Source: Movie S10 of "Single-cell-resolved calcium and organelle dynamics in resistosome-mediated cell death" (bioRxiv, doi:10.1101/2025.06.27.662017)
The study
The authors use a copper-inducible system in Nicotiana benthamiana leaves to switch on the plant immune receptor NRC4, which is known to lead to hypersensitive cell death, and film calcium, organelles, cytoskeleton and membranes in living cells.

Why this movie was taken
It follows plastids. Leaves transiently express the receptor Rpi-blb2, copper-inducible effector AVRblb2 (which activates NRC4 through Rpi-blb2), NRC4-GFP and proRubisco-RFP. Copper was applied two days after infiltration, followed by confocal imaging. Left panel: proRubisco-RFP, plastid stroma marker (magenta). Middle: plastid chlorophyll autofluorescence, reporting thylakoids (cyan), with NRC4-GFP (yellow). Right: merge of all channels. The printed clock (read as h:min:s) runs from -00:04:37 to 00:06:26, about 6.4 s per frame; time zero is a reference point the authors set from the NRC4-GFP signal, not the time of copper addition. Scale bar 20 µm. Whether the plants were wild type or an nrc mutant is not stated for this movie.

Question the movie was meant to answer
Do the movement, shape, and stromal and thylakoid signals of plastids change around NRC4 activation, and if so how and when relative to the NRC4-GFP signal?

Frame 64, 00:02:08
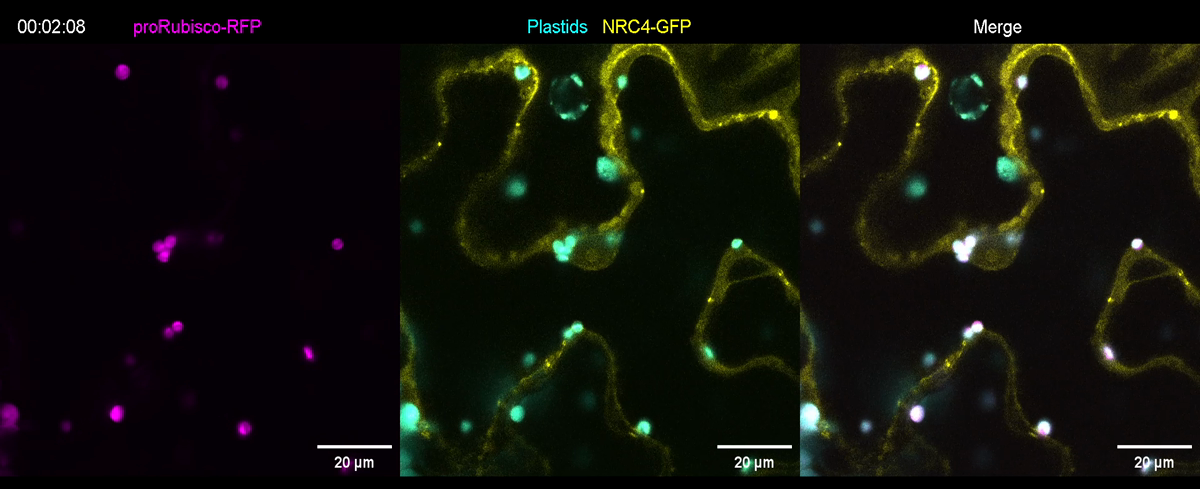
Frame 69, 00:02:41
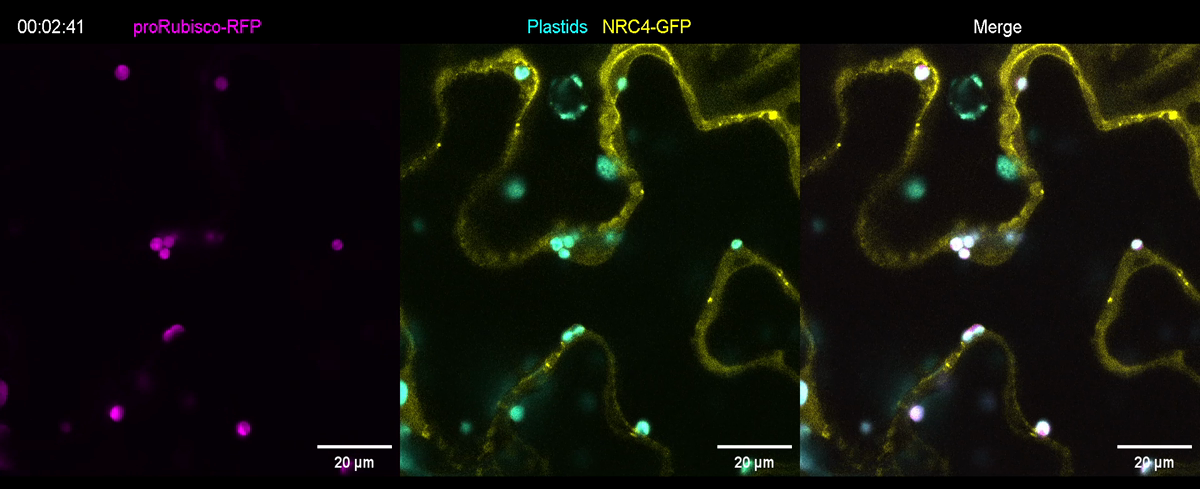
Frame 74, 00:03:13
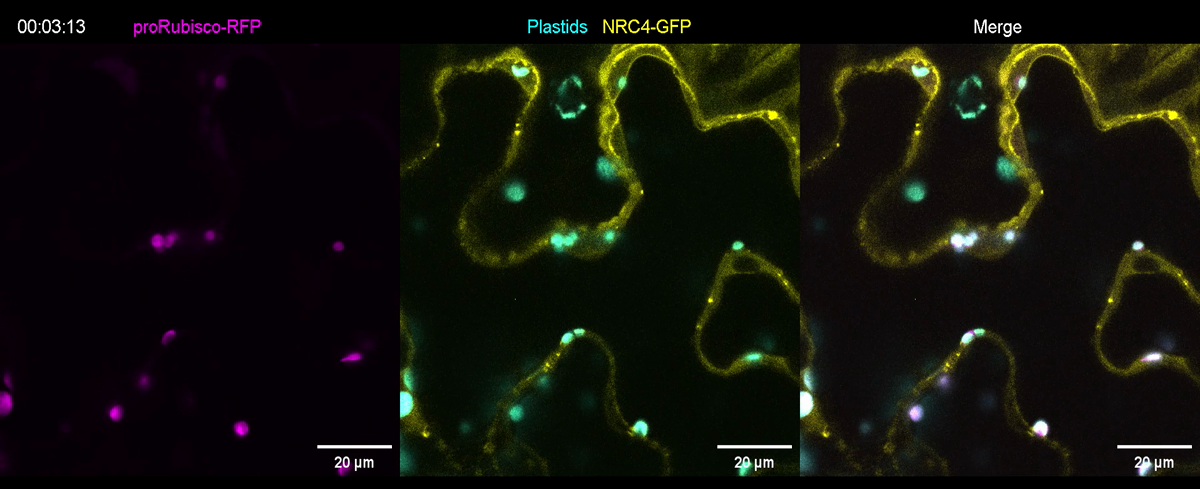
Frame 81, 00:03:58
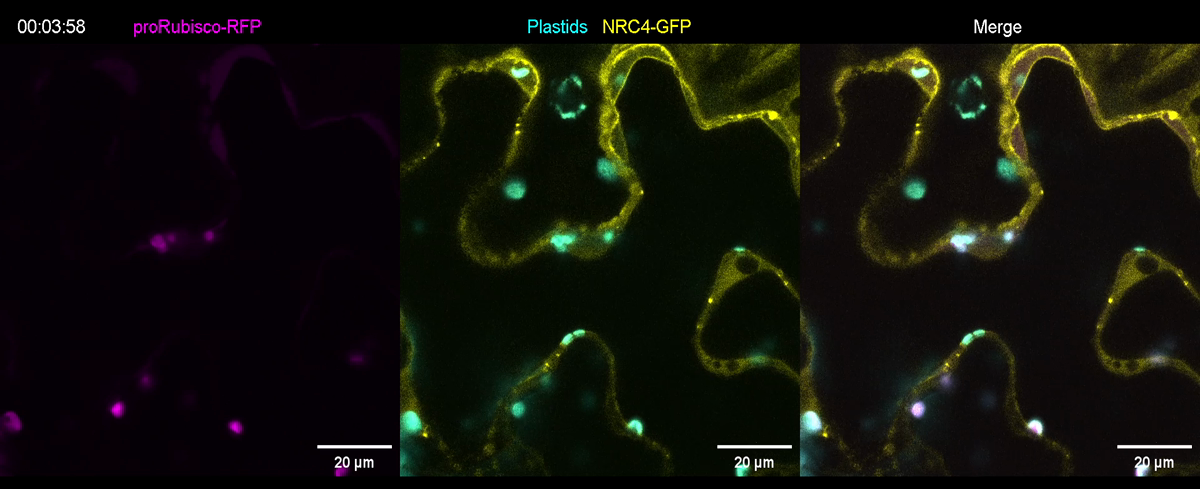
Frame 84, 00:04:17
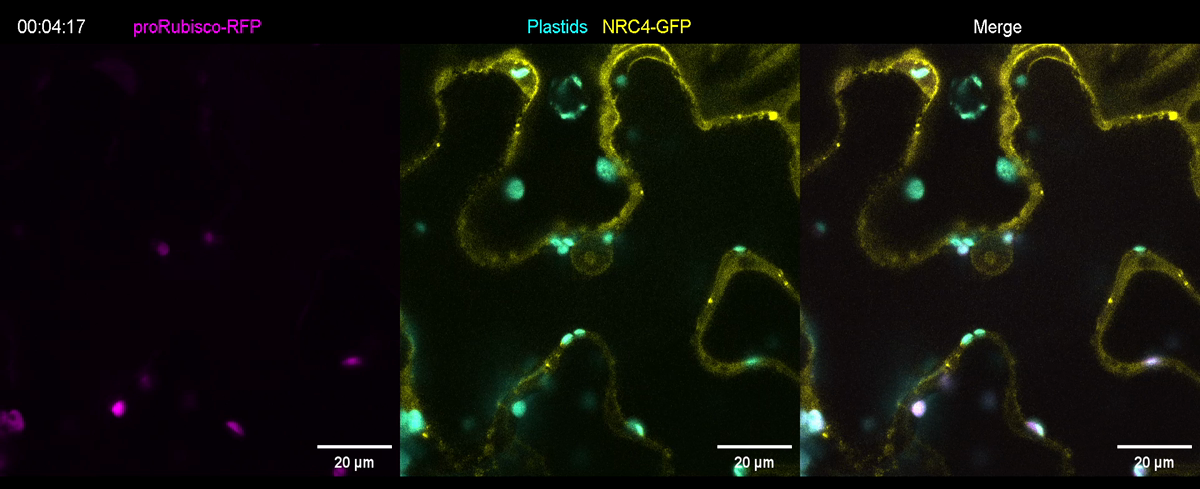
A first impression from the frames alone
Stroma enters the cytoplasm well before the vacuole opens. Seen: RFP from emptied plastids is first confined to cytoplasm while the vacuole stays dark; only at frames 83-84 do pockets drain as faint RFP and NRC4-GFP rise together in this cell's vacuolar space and not in neighbours'. Known: vacuolar collapse is often regarded as a decisive step in plant cell death. Inference: plastid rupture precedes tonoplast failure by up to about 100 s here and could promote it, or both could follow ion flux.

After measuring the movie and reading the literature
Plastids burst before the vacuole opens
In the one leaf cell that could be timed fully, the contents of burst plastids stayed in the thin layer of cytoplasm for about a minute and a half before the central vacuole filled; whether one event causes the other was not tested.

What is missing comes first. The movie has no tonoplast marker or vacuolar dye, and plastids were not manipulated, so whether plastid rupture contributes to vacuole failure is untested. The full sequence could be timed in one cell only.

In that cell the first reader's observation holds. Plastids lose stromal RFP one after another from frame 67, and label collects in cytoplasmic pockets. The vacuole stays dark in RFP and flat in NRC4-GFP to frame 82. At frame 83 (+4:11) both step up in this vacuole and not in its neighbours, and the signal reaches the left lobe two to three frames later. First release precedes opening by about 100 s, the clear left-tip burst by 77 s and the last clear release by about 50 s. Several details qualify this. RFP in the vacuole is clipped at the display floor; a faint rise and slight nuclear relaxation at 81-82 may mark an earlier start; the left-tip pocket stays bright to about frame 88; and some plastids keep stroma until after opening.

The order means that the tonoplast still held proteins after plastid envelopes had failed. It does not make plastid rupture the cause. In the same cell the nucleus begins to flatten near frame 50, before the first release, and rebounds as the vacuole opens. I infer that tension was already building, but shrinkage or rotation could contribute, and the rebound was not clear in Movies S20 or S21. A second cell releases stroma at frame 79 and keeps its vacuole dark to frame 98. I favour a common ionic or osmotic driver at about 60%.

No other opened movie carries the stromal marker. Nuclear BFP shows the analogous two steps in 2 of 2 movies that carry it, in three cells, which supports a late tonoplast but says nothing about plastids.

The paper already reports stromal release into the cytosol from this movie, with a plot that stops before the vacuole opens, and its summary figure puts plastid release before tonoplast breakdown. It makes the same containment argument for nuclear BFP and times tonoplast breakdown in 23 cells. Stromal GFP beside an intact vacuole is known in tobacco, and nuclear flattening followed by tonoplast rupture in lace plant. What remains is the lag measured within one cell, at the early edge of the authors' distribution. The finding is real but largely expected. Stroma, tonoplast and nuclear envelope markers together in many cells would decide how general it is.

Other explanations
1. Plastid rupture promotes tonoplast failure: order fits, untested, about 25%; nuclear flattening before release (1 cell) and a longer lag in the small cell weigh mildly against it.
2. The tonoplast opened earlier elsewhere: GFP flat at five vacuolar sites to frame 82, then spread in 1-3 frames, so a protein-sized hole more than about 20-30 s earlier is unlikely, about 6%; out-of-plane parts of the vacuole were not imaged, and leak of ions or small molecules is untested.
3. Focus, drift, scaling or codec artefact: drift under 0.5 px, no step in neighbours at 83, about 2%; the codec does distort absolute RFP.
4. Pocket RFP is never-imported precursor: the left-tip and top-pocket steps coincide with single plastids losing signal, about 3%.

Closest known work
Nearest: source preprint 10.1101/2025.06.27.662017 (opened) already has the order, from separate cells and markers. Left as new: both events in one cell, n=1, with a lag of about 50-100 s.
PMC3682959 (opened): tobacco stromal GFP enters cytoplasm with intact central vacuole after Erwinia or paraquat. Differs: gradual release from intact chloroplasts in about an hour; no later tonoplast rupture in the passages read.
PMC3466136 (opened): lace plant death; vacuole swells, nucleus flattened against the membrane, tonoplast ruptures, 'nuclear liberation'. Same as my added nuclear measurement. Differs: developmental, over 48 h, no stromal marker.
PMC8290626 (opened): singlet-oxygen chloroplast degradation; no timing match in passages read. PMC8657872 (opened): review; nothing on this order returned.
Lead from memory only, could not be opened (PMC3426130): flu mutant, chloroplast integrity lost before central vacuole rupture.

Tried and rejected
Codec/floor artefact: step is also in unclipped GFP and confined to one cell. Drift: under 0.5 px. Two automatic nuclear-edge measurements failed, replaced by a local edge. Bottom cell as replicate rejected: focus/tissue movement after 98; its GFP box does rise 17 to 33 and RFP 6.7 to 23 by frame 104, cause not separable. S21 box intensities rejected for exact timing: burned-in labels and held frames. Nuclear springback as a general sign of rupture: not clear in S20 or S21. S9 viewed for a vacuolar step, too small to judge. 'All pockets drain together' rejected: left tip lasts to about 88.

